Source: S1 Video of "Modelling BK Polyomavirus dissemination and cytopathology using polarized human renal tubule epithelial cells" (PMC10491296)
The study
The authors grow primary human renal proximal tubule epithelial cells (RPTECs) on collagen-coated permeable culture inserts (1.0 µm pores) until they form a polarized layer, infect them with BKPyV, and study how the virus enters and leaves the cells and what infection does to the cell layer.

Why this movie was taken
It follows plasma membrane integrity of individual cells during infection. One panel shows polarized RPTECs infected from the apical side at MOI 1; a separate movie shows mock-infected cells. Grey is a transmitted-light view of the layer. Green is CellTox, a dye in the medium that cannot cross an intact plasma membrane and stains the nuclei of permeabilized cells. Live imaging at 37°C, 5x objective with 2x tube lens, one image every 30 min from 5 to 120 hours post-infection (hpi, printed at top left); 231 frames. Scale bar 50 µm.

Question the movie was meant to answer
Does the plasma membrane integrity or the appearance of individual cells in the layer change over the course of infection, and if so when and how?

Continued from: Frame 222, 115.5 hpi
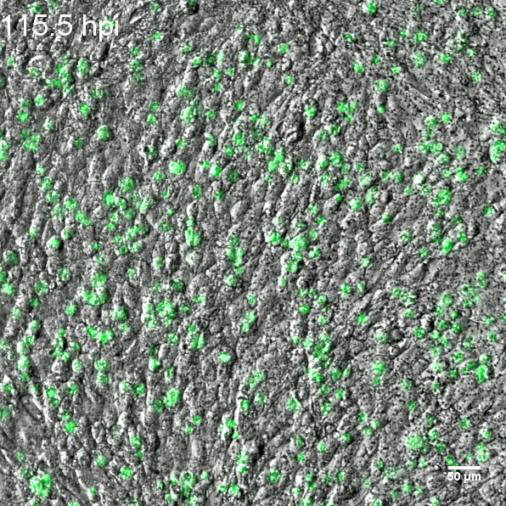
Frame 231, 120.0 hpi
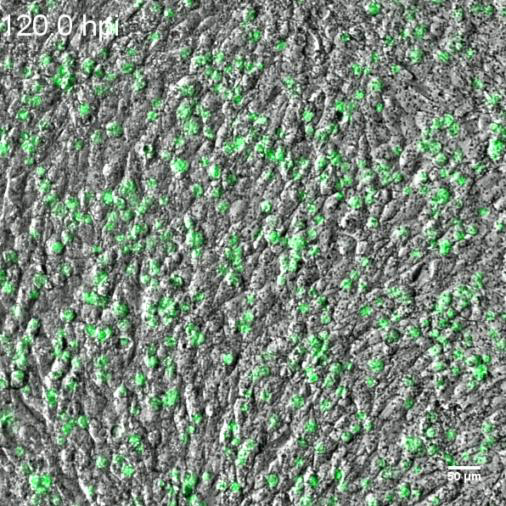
The infected layer keeps losing scattered cells to membrane failure through 120 hpi: roughly 60 more nuclei admit CellTox in 4.5 hours. Nearly 400 are now stained in this field, while the uninfected (mock) layer ends with about twenty, no more than it began with. This links the losses to infection, although nothing marks which cells carry virus.

Shape and leakage stay uncoupled in timing. One oval cell in the left-centre contracts into a compact, raised body but excludes dye at 120.0, probably detaching. The elongated cell near the middle also still excludes it. The blister in the upper left loses its outline, probably by collapse.

Right of centre, a raised cell flattens at about 116 and leaves a shallow pit, roughly 20 µm wide, that opens from 116.5 and stays to the end with no stain inside. Its shading is the reverse of a raised cell's. Probably a cell slid off or its neighbours pulled apart, the first visible break in an otherwise closed layer.

The unstained part of the layer has also become coarser in relief than in early infection, far more than in the mock layer, so survivors are changing shape too. Overall, membranes hold until about 43 hpi, then fail asynchronously, sometimes after clear rounding, and corpses accumulate while many cells remain impermeable. That timing fits lytic BKPyV release, with cell shedding as part of it.

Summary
Polarized proximal tubule cells form a continuous sheet in which each living cell's plasma membrane keeps CellTox away from its DNA. After apical BKPyV infection, known biology puts viral entry, early gene expression and genome replication in the first one to two days, with lytic release estimated at about two days in these cells (PMC11657676). Through about 43 hpi the cells here only shift past one another, with a few old stained remnants, falling from nine to five, and transient shape changes. From 43.0 to 52.0 hpi, four cells become permeable. Scattered breaches then accumulate at a rising rate: about 20 stained nuclei at 60.0 hpi, 65 at 82.5, 150 at 100.0, 280 at 111.0 and nearly 400 at 120.0. The uninfected (mock) layer, imaged in the same way, starts with about 25 stained nuclei and ends with about twenty. Some cells round up for hours before rupturing, and some balloon hours afterwards. Corpses persist, while survivors probably cover the dying sites; only one small pit opens, from 116.5. This fits asynchronous lytic release, perhaps with second-round infections after about 90 hpi, but no signal here identifies infected cells. CellTox also reports single-cell membranes, not tight-junction sealing.

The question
Yes: both change, late and cell by cell. Membranes are almost all intact at 5.0 hpi and remain so until the first lasting breaches at 43.0, 45.5, 49.0 and 52.0. Permeable cells then accumulate to 120.0, although many cells still exclude dye at the end. Rounding before leakage shows at 57.0–59.0, 72.0–77.0, 82.5–95.0, 102.0–103.5 and 111.0–115.5; the breach often appears within one 30 min interval. It is not universal: about a third of breaching cells are strikingly raised just before dye entry, against a tenth of random sites, and the first two were not. Other cells swell after staining, as from 61.5. The relief of the unstained layer also coarsens, by about 60% from 20 to 117.5 hpi against about 20% in the mock, though focus could add to this. Because the mock layer shows no such rise in permeable cells, the loss is tied to infection. Whether each dying cell is itself infected, and dies by lysis or apoptosis, still needs viral and caspase markers.

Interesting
1. Rounding can precede dye entry by one to more than twelve hours, so attachment or volume control may fail before the membrane. I am confident of the order in several cells, not of the mechanism. In companion movies with a membrane dye, one cell stains first and is then compressed and moves up out of the layer, while another slides off and leaves a bare patch. Both routes would resemble shedding of decoy cells into urine. Imaging late viral protein and caspase activity, with and without inhibitors of apoptosis or necroptosis, would test which route infected cells take.

2. Some permeable cells balloon. One sphere grows from a cell that had leaked at 49.0, starts at 61.5, reaches over 30 µm and vanishes between 99.0 and 99.5 hpi. Its reversed shading fits watery contents, so it could be an osmotic blister that holds virus or debris and then releases it. The swelling is clear; its contents are unknown. Labelled capsids, high-resolution z-stacks and osmotic protectants could tell.

3. Stained nuclei look grouped by 100.0 and 120.0 hpi, but new breaches are no closer to existing corpses than random sites would be (about 28 against 29 µm at 97–107.5 hpi). Local spread is therefore not evident, and crowding of corpses explains most groups. The rate does climb after about 90 hpi, when second-round infection becomes possible. Neutralizing antibody added after entry would show whether that climb depends on released virus.

